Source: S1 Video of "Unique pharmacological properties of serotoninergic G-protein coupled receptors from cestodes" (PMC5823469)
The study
The authors clone serotonin-responsive G-protein coupled receptors from two tapeworms, Echinococcus granulosus and Mesocestoides corti, test them in cultured cells, and examine how serotonin and related compounds affect movement of the living larvae.

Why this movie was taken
It accompanies the motility tests on M. corti tetrathyridia, the larval stage, taken from the peritoneal cavity of infected mice. Larvae were kept one per well in U-shaped 96-well plates and incubated overnight at 37 °C, then filmed in RPMI medium alone (control) or in RPMI with 1000 µM serotonin. Imaging is by transmitted light, with a digital camera on an inverted microscope; there is no fluorescent marker. The frames show a single round field with one larva. Control and serotonin clips probably follow one another, control first, but no label in the frames seen confirms the order or the changeover. The methods give 15 s of recording per video; playback speed, clock and scale bar are not given.

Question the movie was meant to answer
Does a tetrathyridium's movement differ between medium alone and medium with serotonin, and if so, how?

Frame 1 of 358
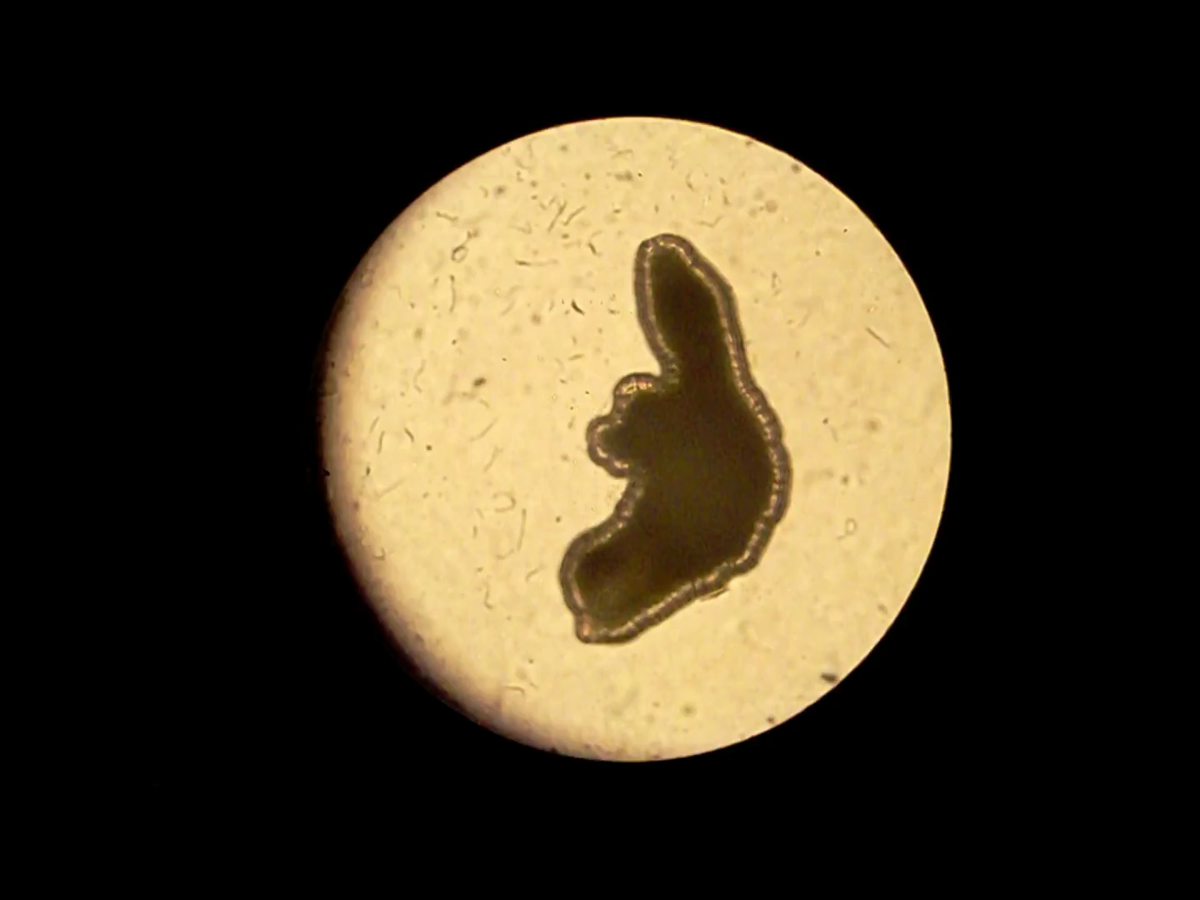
The animal is a single tetrathyridium, the larval stage of *M. corti*, a solid flatworm with no gut or skeleton. A living syncytial tegument covers it and absorbs nutrients. Beneath lie circular and longitudinal muscle fibres, then a parenchyma of cells and mineral corpuscles, probably dense enough here to block the transmitted light, leaving only the thinner rim translucent. With no rigid parts, the worm moves by working its muscles against its own nearly constant volume: circular fibres narrow and lengthen a region, longitudinal fibres shorten and thicken it, and one-sided shortening bends it.

Serotonin is already reported to stimulate the motility of this larva, and it excites muscle strips of another tapeworm, *Hymenolepis diminuta* (both reviewed in PMC8394519), probably through G-protein coupled receptors. The experiment asks whether bath-applied serotonin changes that motor output; this opening is probably the medium-only control, though nothing labels it.

The larva now holds an uneven posture, with one end drawn out and narrow, the middle thick, and the whole body bent. The scalloped rim and the two rounded lobes on the concave side fit body wall buckled by local shortening, although the lobes could instead belong to the scolex and its suckers. A still shows posture, not contraction rate, so I cannot yet say which end is anterior or how active the worm is.

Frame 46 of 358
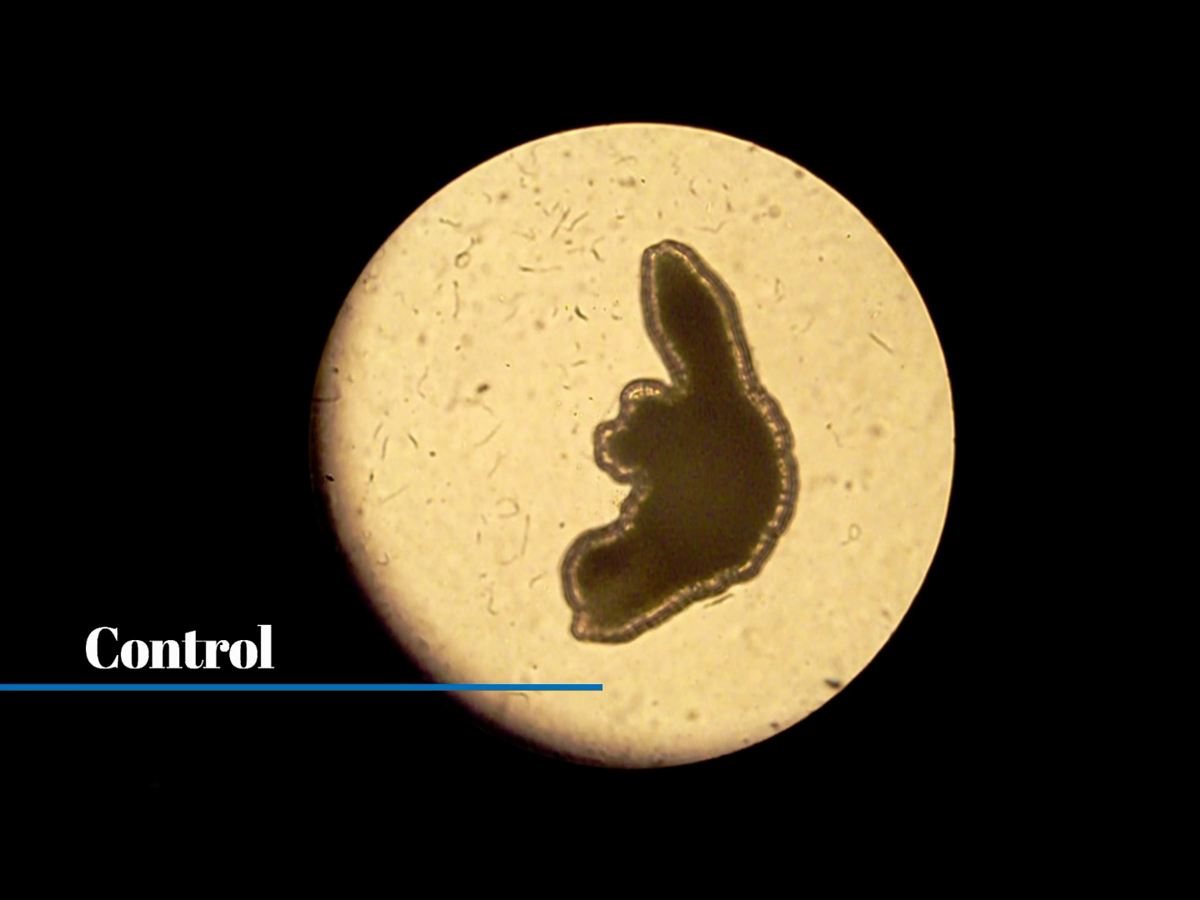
In medium alone, the larva makes only small, slow adjustments of its body wall, with no full cycle of extension and shortening. The label now confirms that this is the control, settling the doubt in my first note, so this is the baseline to compare with serotonin.

The blunt end farther from the narrow tip has drawn in a little, so the distance between the two ends falls by about 1.5%. The outer wall of the thick middle has edged outward, and where the narrow end joins it the wall is now more sharply indented. This would fit weak longitudinal shortening with local narrowing by circular fibres, probably driven by the worm's own nervous activity. Because the parts of the body move relative to one another, this is a change of shape, not just a shift of the whole field.

The overall bend persists, suggesting sustained muscle tone. The two lobes also keep their shape, which slightly weakens the idea of brief buckling but fits either a held contraction or fixed anatomy. Neither end can yet be called anterior.

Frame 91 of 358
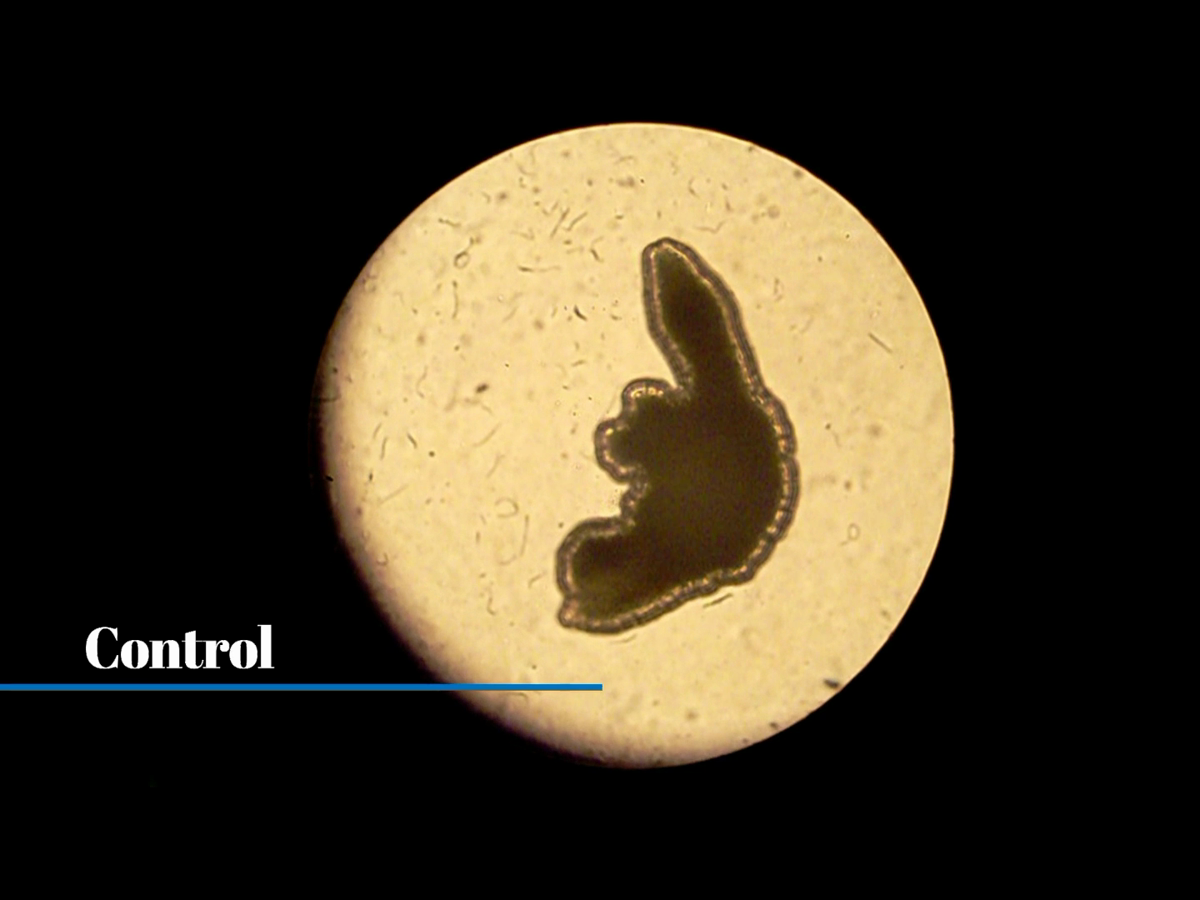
The control larva is slowly bending its blunt end toward its concave side, while the rest of the body mostly holds its posture. The movement builds gradually in one direction. The blunt end's outer margin keeps drawing in, its inner margin advances toward the lobes, and its tip reaches slightly outward. The distance between the two ends falls by nearly another 2%, while the narrow tip stays where it was, so the body itself has bent.

Longitudinal fibres on the concave side are probably shortening a little more than those opposite, which would bend the end without needing much overall shortening. The drawing-in I described earlier therefore continues as one slow bend and has not yet reversed.

The narrow end barely changes and the two lobes keep their shape, so this motor activity is local. No wave passes along the body. The baseline remains weak but not zero, showing that this larva moves without added serotonin.

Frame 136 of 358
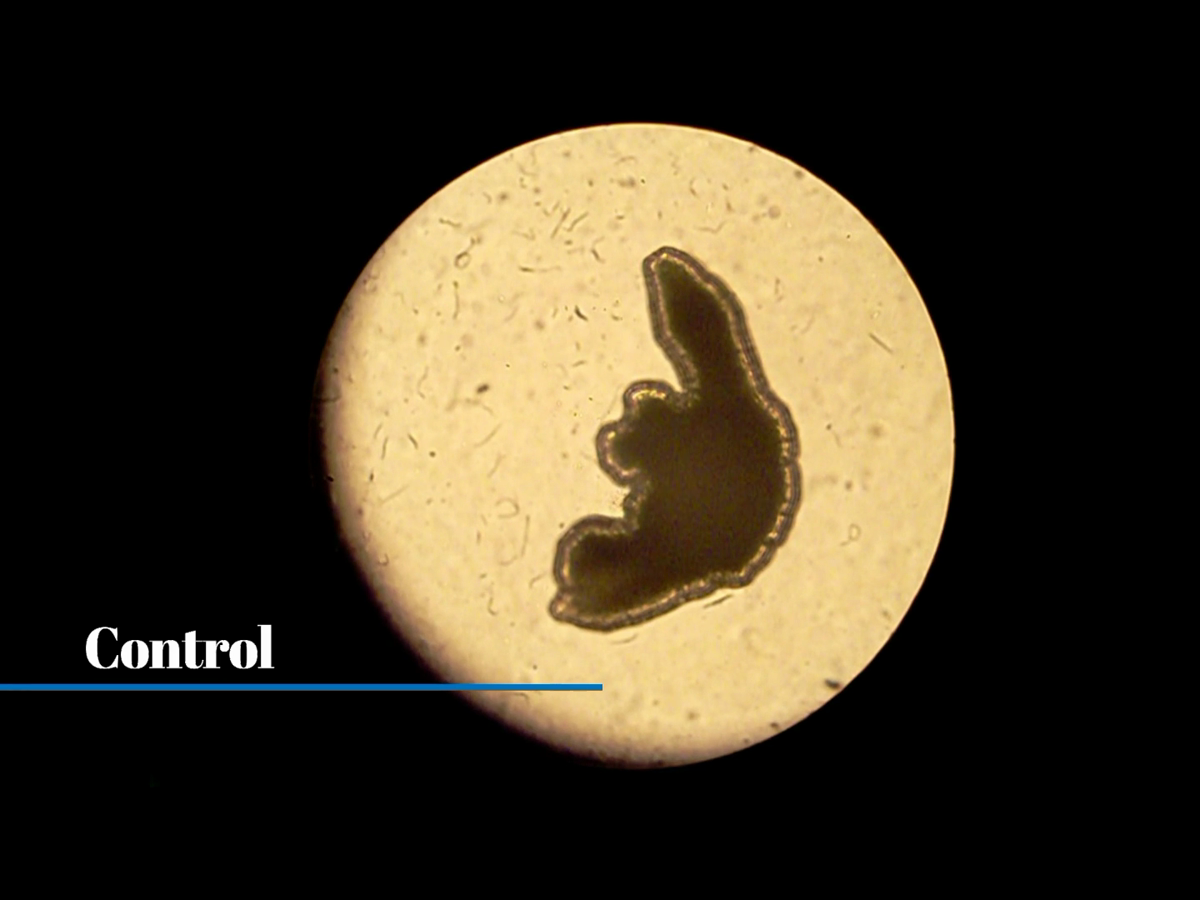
The control larva now works both ends weakly: the narrow end draws in while the blunt end keeps reaching toward the concave side. The narrow tip retreats slightly toward the body and becomes more angular, and the outer wall of the thick middle bulges a little farther out. At the blunt end, the outer corner pushes out and stands off as a small knob. The distance between the two ends falls by nearly 3%, so the worm has changed shape rather than drifted.

Longitudinal fibres in the narrow end are probably shortening, displacing some tissue toward the middle, while circular fibres pinch the blunt corner so that it protrudes. The two ends could be mechanically linked through the worm's constant volume, but such small, gradual changes could equally be independent.

The narrow end, nearly still before, is thus also active. The lobes still hold their shape, and no wave crosses the body, so the medium-only baseline remains slow, low-amplitude movement without locomotion.

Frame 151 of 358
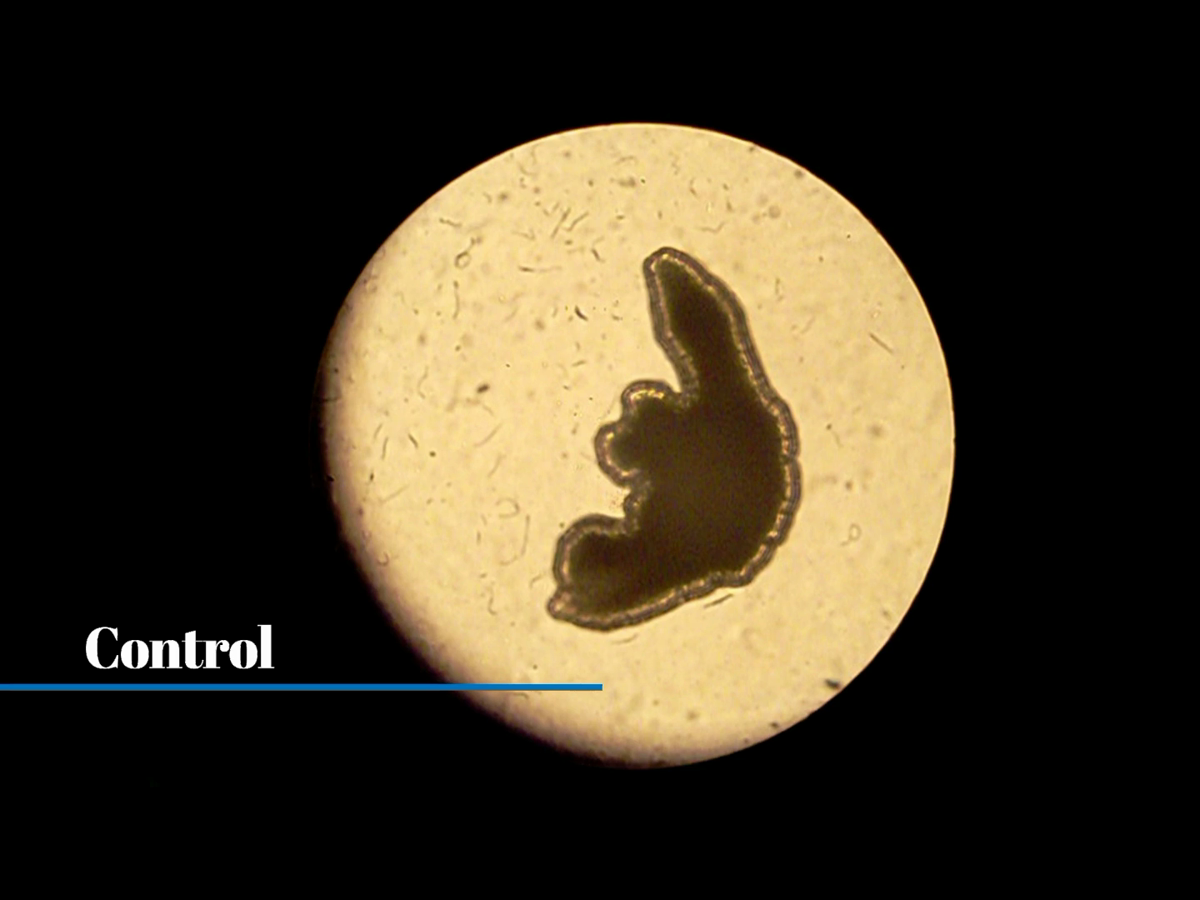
The control larva is almost at rest over this short interval, holding its bent posture with sustained muscle tone rather than starting a new movement. The narrow end has stopped drawing in, and the outer wall of the middle keeps its bulge. Only the small knob at the blunt corner perhaps creeps a little farther out, in the same direction as before, a shift barely above what can be resolved.

The knob has neither relaxed nor been passed along the body, so the fibres around it are probably holding a slow, local contraction. Passive stiffness of the body wall could also keep this shape without much active force, and the images cannot separate the two. The interval is only a third as long as the earlier ones, so less change is expected and this stillness does not by itself show that activity is declining. It fits the slow, low-amplitude baseline in medium alone.

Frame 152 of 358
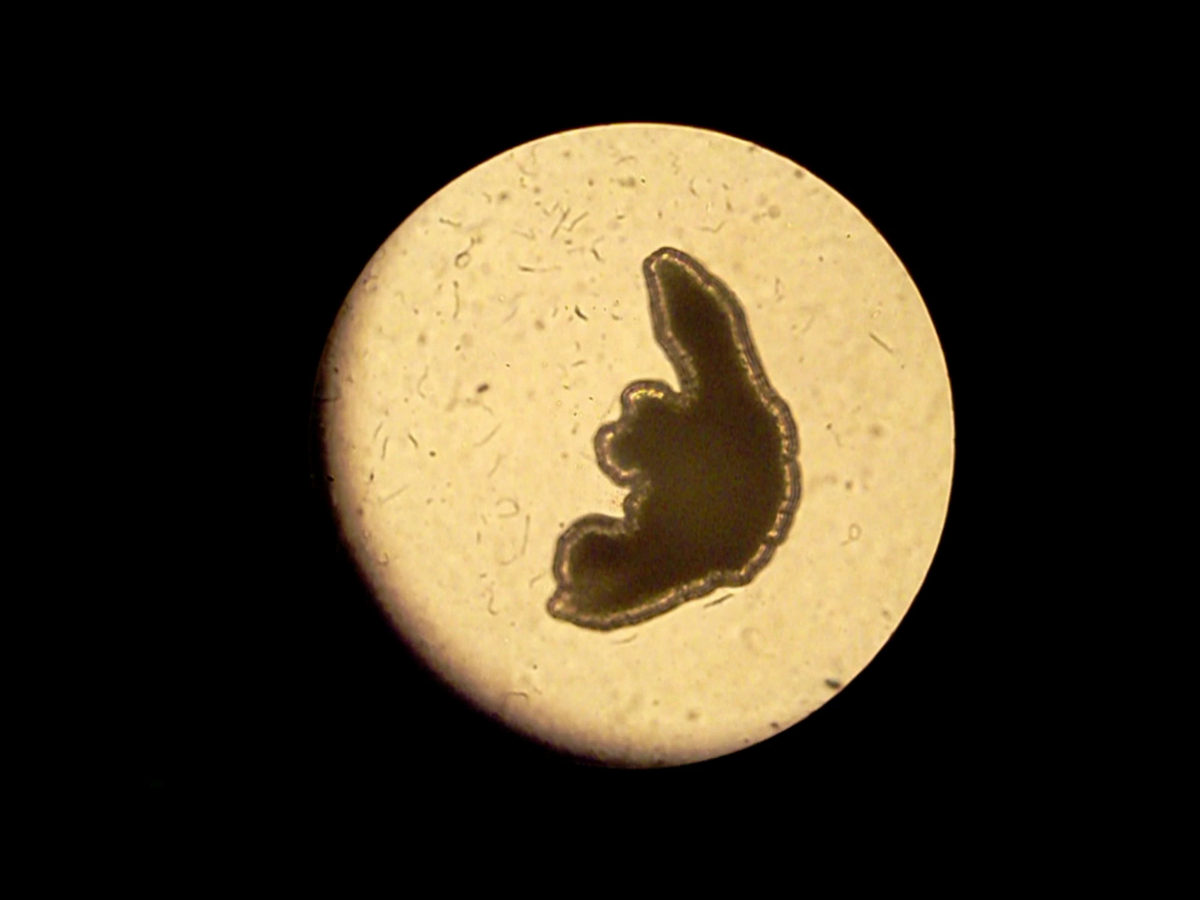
The control larva has not visibly moved over this single-frame step: the bend, the drawn-in narrow end, the two lobes and the knob at the blunt corner all keep their outlines. One frame is too short for the slow body wall adjustments seen earlier to show, so this stillness says nothing new about muscle tone or activity.

The "Control" label has disappeared, but the same worm lies in the same posture among the same debris, so this is almost certainly still the medium-only recording. The loss of the label should not be read as the start of serotonin exposure, and any response to serotonin has yet to be seen.

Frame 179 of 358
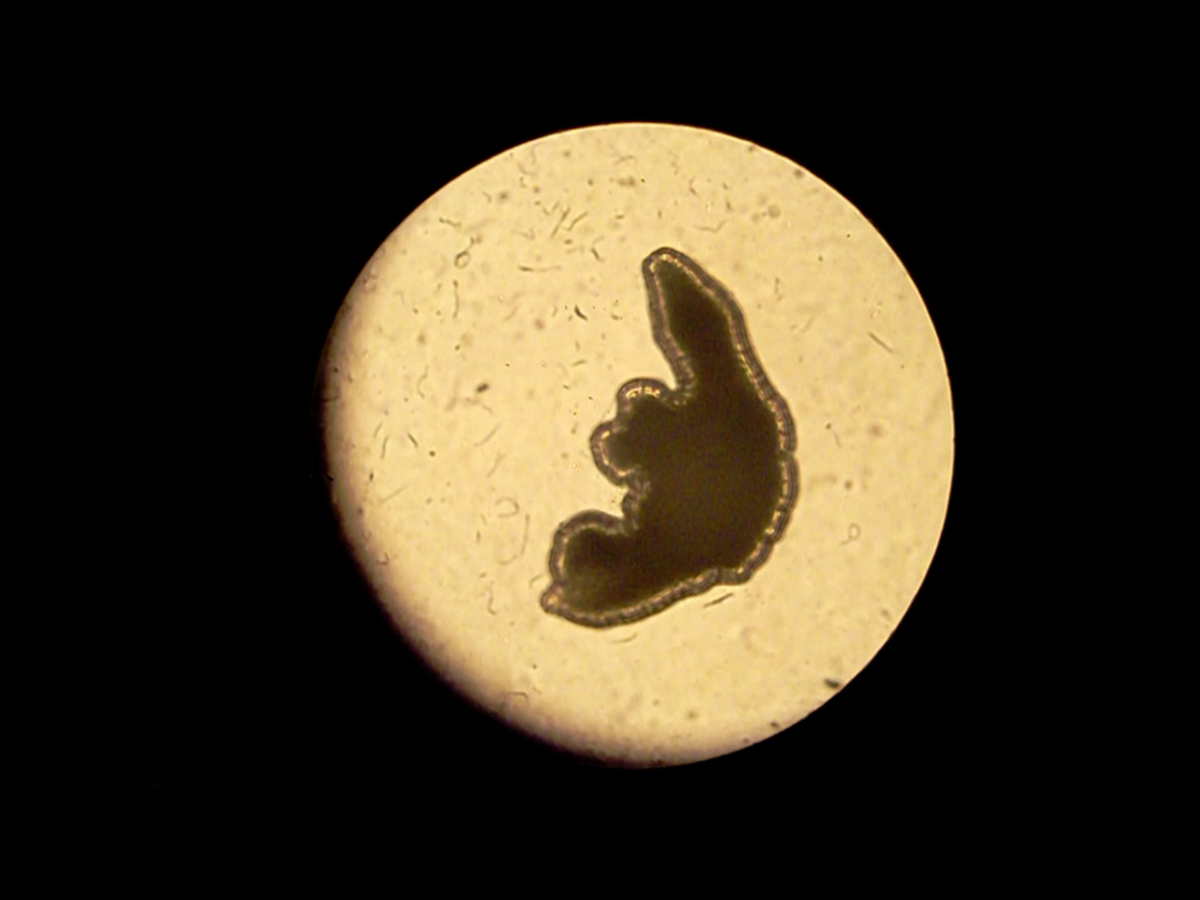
The control larva is slowly shifting its middle and blunt end toward the concave side, while its narrow tip stays in place. The lobes and the knobbed corner advance gradually by a small amount, and the outer wall behind them follows inward. The middle moves while the narrow tip does not, so the worm's posture has changed and this is not a shift of the whole field. Because both walls move the same way, this looks more like a slight swing of the body than a local swelling. Slightly stronger longitudinal tone on one side could produce it, with the narrow end perhaps resting against the well as a pivot, though no attachment is visible.

The knob also becomes more pointed and advances farther than the walls beside it, so its doubtful outward creep in my earlier note now looks real: the slow reach was continuing. The middle does the opposite of what it did before, since its outer wall had been bulging outward and now gives part of that back. The lobes travel with the middle but keep their shape, which still fits either held folds or fixed anatomy. The movement remains weak, as expected if this is still medium alone: a one-way reach at the blunt end with a small, slow reversal in the middle.

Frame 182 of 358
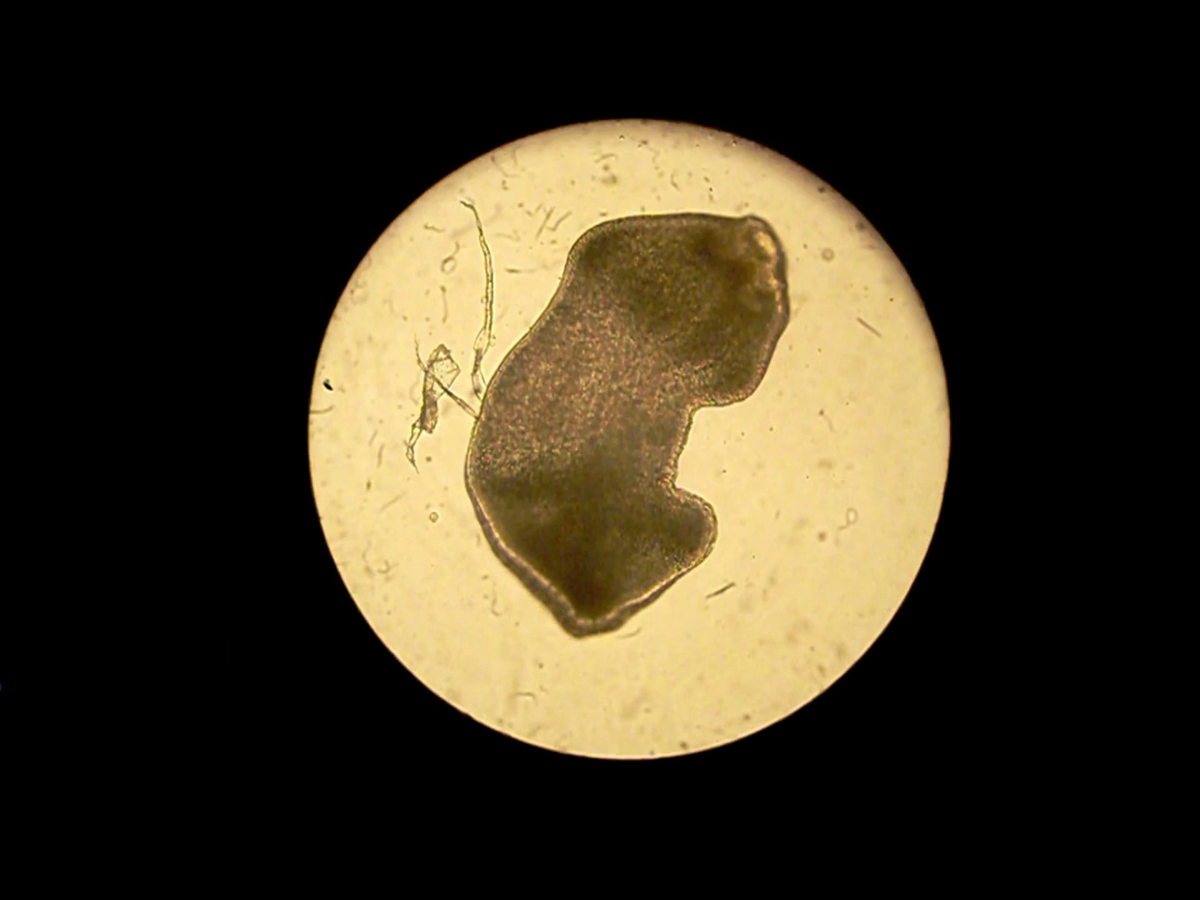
The recording has cut to a new clip, probably the one in serotonin, although no label is visible here. The broad, smooth-walled larva appears within one frame, far too abruptly for muscle relaxation, so this shape difference is not a response we watched.

This larva has a wider body and thinner rim, and covers roughly one and a half times the area of the control. Light now passes through its granular parenchyma, as expected if the tissue is spread thinner, perhaps with less circular muscle tone, though a larger animal or brighter illumination could contribute. A deep notch on one side still suggests local contraction. The pale structures at one end could be suckers, making that end anterior, but I cannot confirm this. Whether this is another larva is also uncertain, and one posture says nothing yet about movement.

The same small marks recur in both clips, so many probably lie in the optics and cannot serve as fixed points in the well; movement has to be judged from one part of the body against another.

